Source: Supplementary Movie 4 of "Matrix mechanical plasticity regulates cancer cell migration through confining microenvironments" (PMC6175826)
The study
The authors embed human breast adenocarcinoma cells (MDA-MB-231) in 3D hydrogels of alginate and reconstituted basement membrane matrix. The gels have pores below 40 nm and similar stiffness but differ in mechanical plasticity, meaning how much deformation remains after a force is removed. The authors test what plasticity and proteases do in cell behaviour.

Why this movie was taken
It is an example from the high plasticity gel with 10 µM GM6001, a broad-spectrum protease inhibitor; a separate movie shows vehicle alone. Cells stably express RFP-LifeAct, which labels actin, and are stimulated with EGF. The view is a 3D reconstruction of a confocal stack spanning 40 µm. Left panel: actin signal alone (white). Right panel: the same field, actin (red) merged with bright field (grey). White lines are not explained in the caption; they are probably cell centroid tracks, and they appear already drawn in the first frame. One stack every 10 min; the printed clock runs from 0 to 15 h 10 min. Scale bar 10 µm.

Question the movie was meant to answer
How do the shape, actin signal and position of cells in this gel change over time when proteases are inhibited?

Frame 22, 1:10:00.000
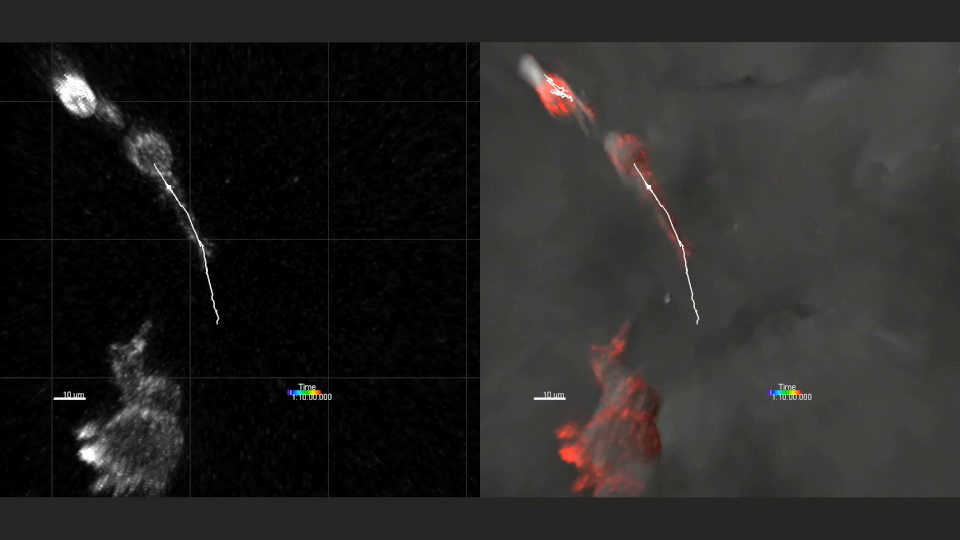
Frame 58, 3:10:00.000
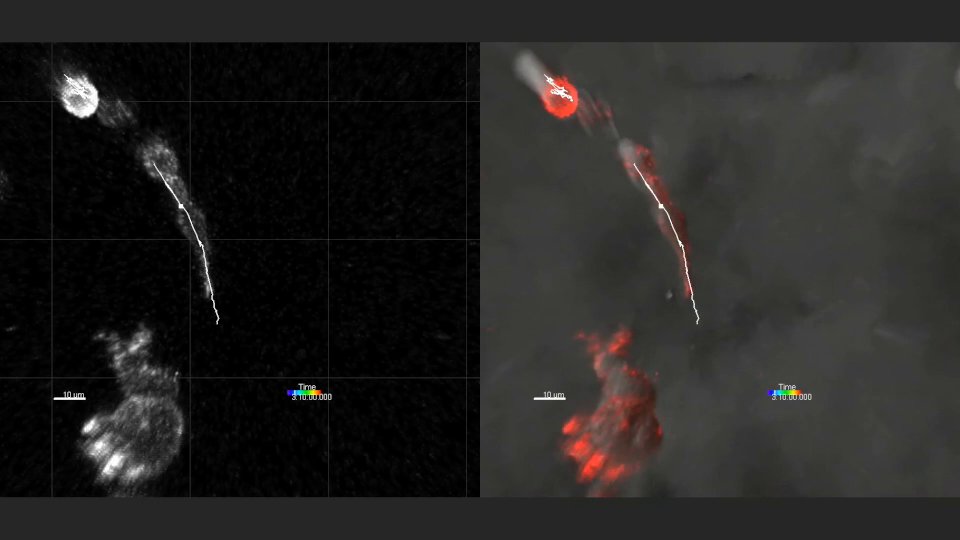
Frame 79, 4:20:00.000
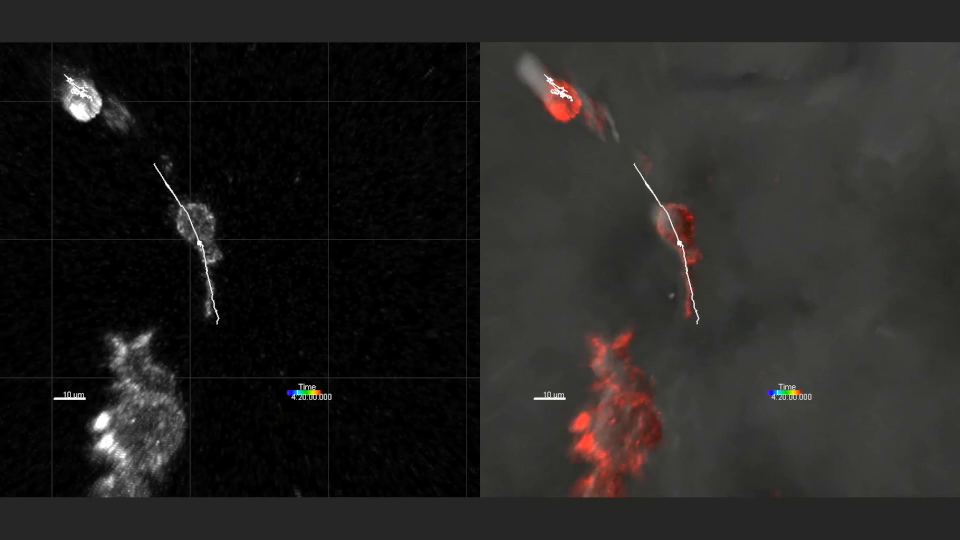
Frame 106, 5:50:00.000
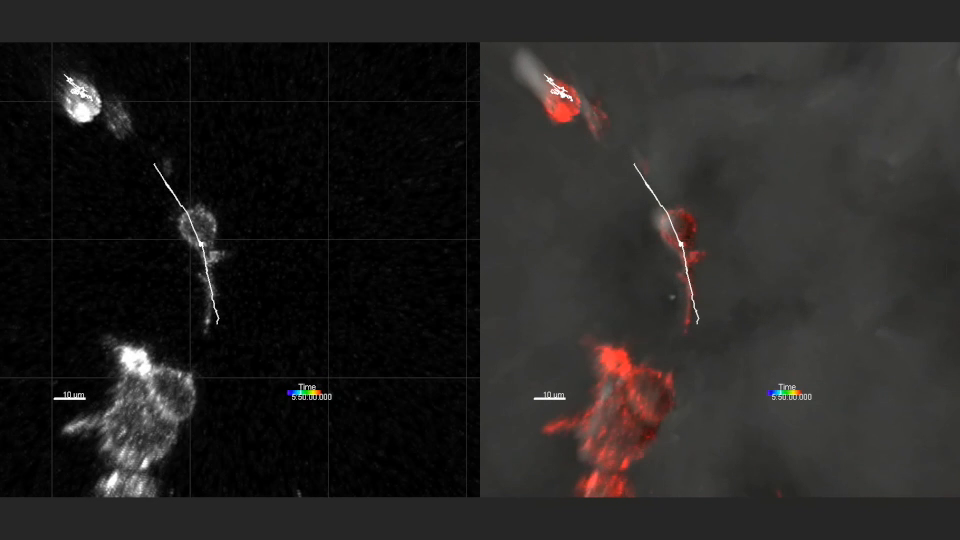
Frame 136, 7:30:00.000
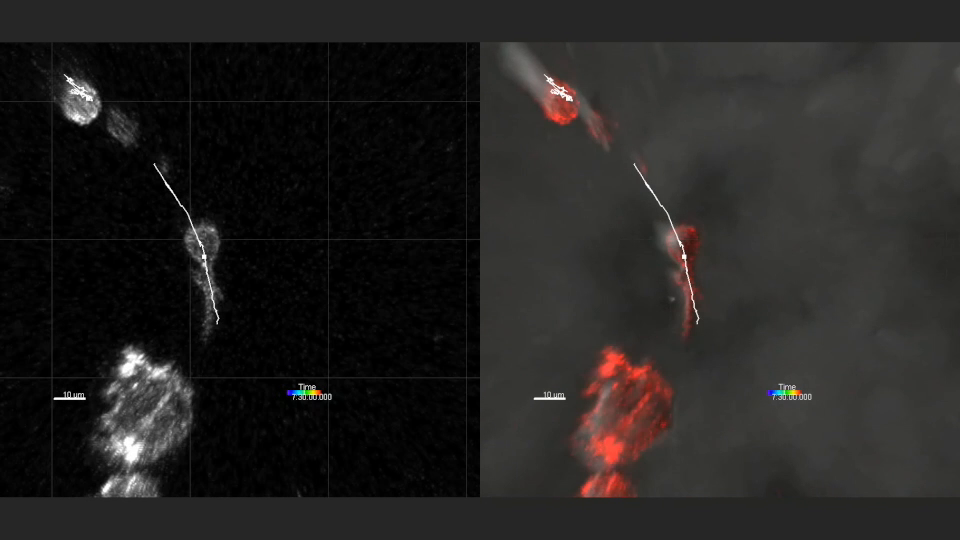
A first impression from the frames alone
Protrusions repeatedly return to nearly the same end point in the gel, even after the cells rearrange and round up. Seen: the upper protrusion extends and compacts many times, yet its tip reaches nearly the same place, within several micrometres, at about 0:50, 1:10, 3:10, 5:10, 6:50 and 8:10 to 8:40. After the cap forms and the group rounds up (10:50 to 13:00), a thin process again rises in that area at 14:50 to 15:00. The smaller compartment lies beneath the protrusion early and has moved away by 8:40, so a different part of the group, perhaps a different cell, seems to use the same site. Inference: the gel may keep a plastic dent or weakened pocket that guides later protrusions, acting as a mechanical memory outside the cell. It could also be a hard limit that the protrusions cannot pass. Alternatives are a persistent cell polarity or an adhesion site.

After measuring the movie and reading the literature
Cancer cell arm regrows in the same direction
One cluster of breast cancer cells regrew an arm four times into the same side of the gel, but none of those four end points lay within 2 micrometres of another and the grouping was no tighter than expected by chance, so this movie does not show that the gel remembers the spot.

The memory claim is not established. The tests that would decide it, gel recovery between cycles and a matched low plasticity movie, cannot be run here, and the tip-clustering test came out against it.

A cluster of cancer cells at the lower left sends an actin-rich arm upward into the gel. The first reader noted that the arm keeps ending at nearly the same place and suggested that the plastic gel remembers the site.

The bright-field image moves by less than a pixel in 15 hours, so positions can be compared. From 0:10 to about 4:40 the arm never leaves: it is one forked, standing process whose ends fluctuate, so the early dates are not returns. Four clearer regrowths follow compaction at 6:10, 7:30, 7:50 and 9:40. All four go to the same upper sector, but 0 of 6 pairs of end points agree within 2 µm and the widest pair is 7.9 µm apart (images). Counting all seven major extensions before 10:20, the ends fill a patch of about 6 by 8 µm. The closest pair, 2:00 and 6:40, agrees within 1.6 µm. A second fork ends to the left. The faint process at 14:50 to 15:10 stops 2.5 to 9 µm short, in strongly faded signal.

The grouping is no tighter than chance: surrogate traces give peaks just as alike (observed spread 2.07 µm, surrogate mean 1.89 µm, P=0.64). Tip height follows the cell body (r about 0.65), and reach falls with time, which argues against a fixed wall. Because the cluster scarcely moves, a persistent pole, an adhesion site and a site in the gel predict nearly the same picture. A projection cannot say which cell owns the arm.

One high plasticity cell in Movie 11 speaks the other way: its thin protrusion shortens by some 16 µm or more and regrows once to within 2 µm of its former end, though a faint thread may have stayed, and it does not return after 2:35. Movie 10, low plasticity, has no protrusion long enough to test.

The source paper covers most of this. It cites this very movie for oscillatory protrusions, plots their lengths, shows densification outlasting a retracted protrusion and channels outlasting the cells, and argues that pores widen in stages. In what I read it does not map tip positions; Supplementary Fig. 9 I did not view.

Seen: loose recurrence in one sector of one cluster. Untested: its cause. Regrowth from a stable pole is sufficient (about 60%). Guidance by a dent in the gel is plausible and is essentially the authors' own idea.

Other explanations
1. A plastic pocket or channel in the gel guides later arms. For: Fig. 4g shows densified gel persisting after a protrusion retracts, Fig. 4i channels persisting after cell lysis; one Movie 11 return within 2 µm. Against: 0 of 6 end-point pairs within 2 µm, sideways shifts up to 7 µm, no excess clustering, no matrix label here. About 30% as a real contributor beyond polarity.
2. Hard limit in the gel. For: tips never pass y about 311. Against: weak skew, and reach declines rather than stopping at a wall. About 5%.
3. One standing process fluctuating. Seen for about 0:10-4:40; does not explain regrowth after 7:50.
4. A different cell re-using the site. The compartments do rearrange, but ownership of the arm cannot be assigned in a 40 µm projection. Not testable.
5. Drift or bleaching: drift excluded; fading weakens everything after about 13 h.

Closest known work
PMC6175826 (source; opened, text read in large part, Figs 2-4 and Supplementary Fig. 7 viewed) is the nearest: same cells, same gel, oscillating protrusions, lasting mark in the gel after retraction. It measures protrusion length, not where tips end. Left over here: a loose tip-position scatter from one cluster, which is not evidence for memory.
PMC8786978 (opened for passages): computational model of repeated invadopodial elongation-retraction in a fibre network, citing the source paper; differs in including MT1-MMP degradation, cycles of minutes, and no test of site memory that I saw.
PMC8257581 (search result only, not opened): migrating cells guided by long-lived spatial memory of their self-changed environment; similar idea for cell trajectories, not protrusions.
PMC6980736 (search result only, not opened): model of protrusion dynamics in a degradable viscoelastic matrix.

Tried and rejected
Tests the memory claim needs: (1) tighter tip clustering than expected: run, came out against. (2) Return to the same point after full retraction: run, 0 of 6 pairs within 2 µm here; 1 return within 2 µm in one Movie 11 cell. (3) Sector specificity: run; most peaks of at least 3 µm at 70-75 degrees (14 and 12), but 13 at 115 and 9-10 near 195-205 degrees, so not unique (115-120 degrees partly reflects the second fork and edge crossing). (4) Gel recovery between cycles: cannot be run, no matrix label. (5) Low plasticity comparison: cannot be run, Movie 10 too short and without long protrusions. (6) Which cell owns the arm: cannot be run in projection.
Also: drift rejected. Topmost-tip tracking with a wide mask leaked into the grid line and central cell after 10:50 and was replaced by a mask cut at x=186. Hard ceiling by skew: weak. Movies 1 and 18 unsuitable.

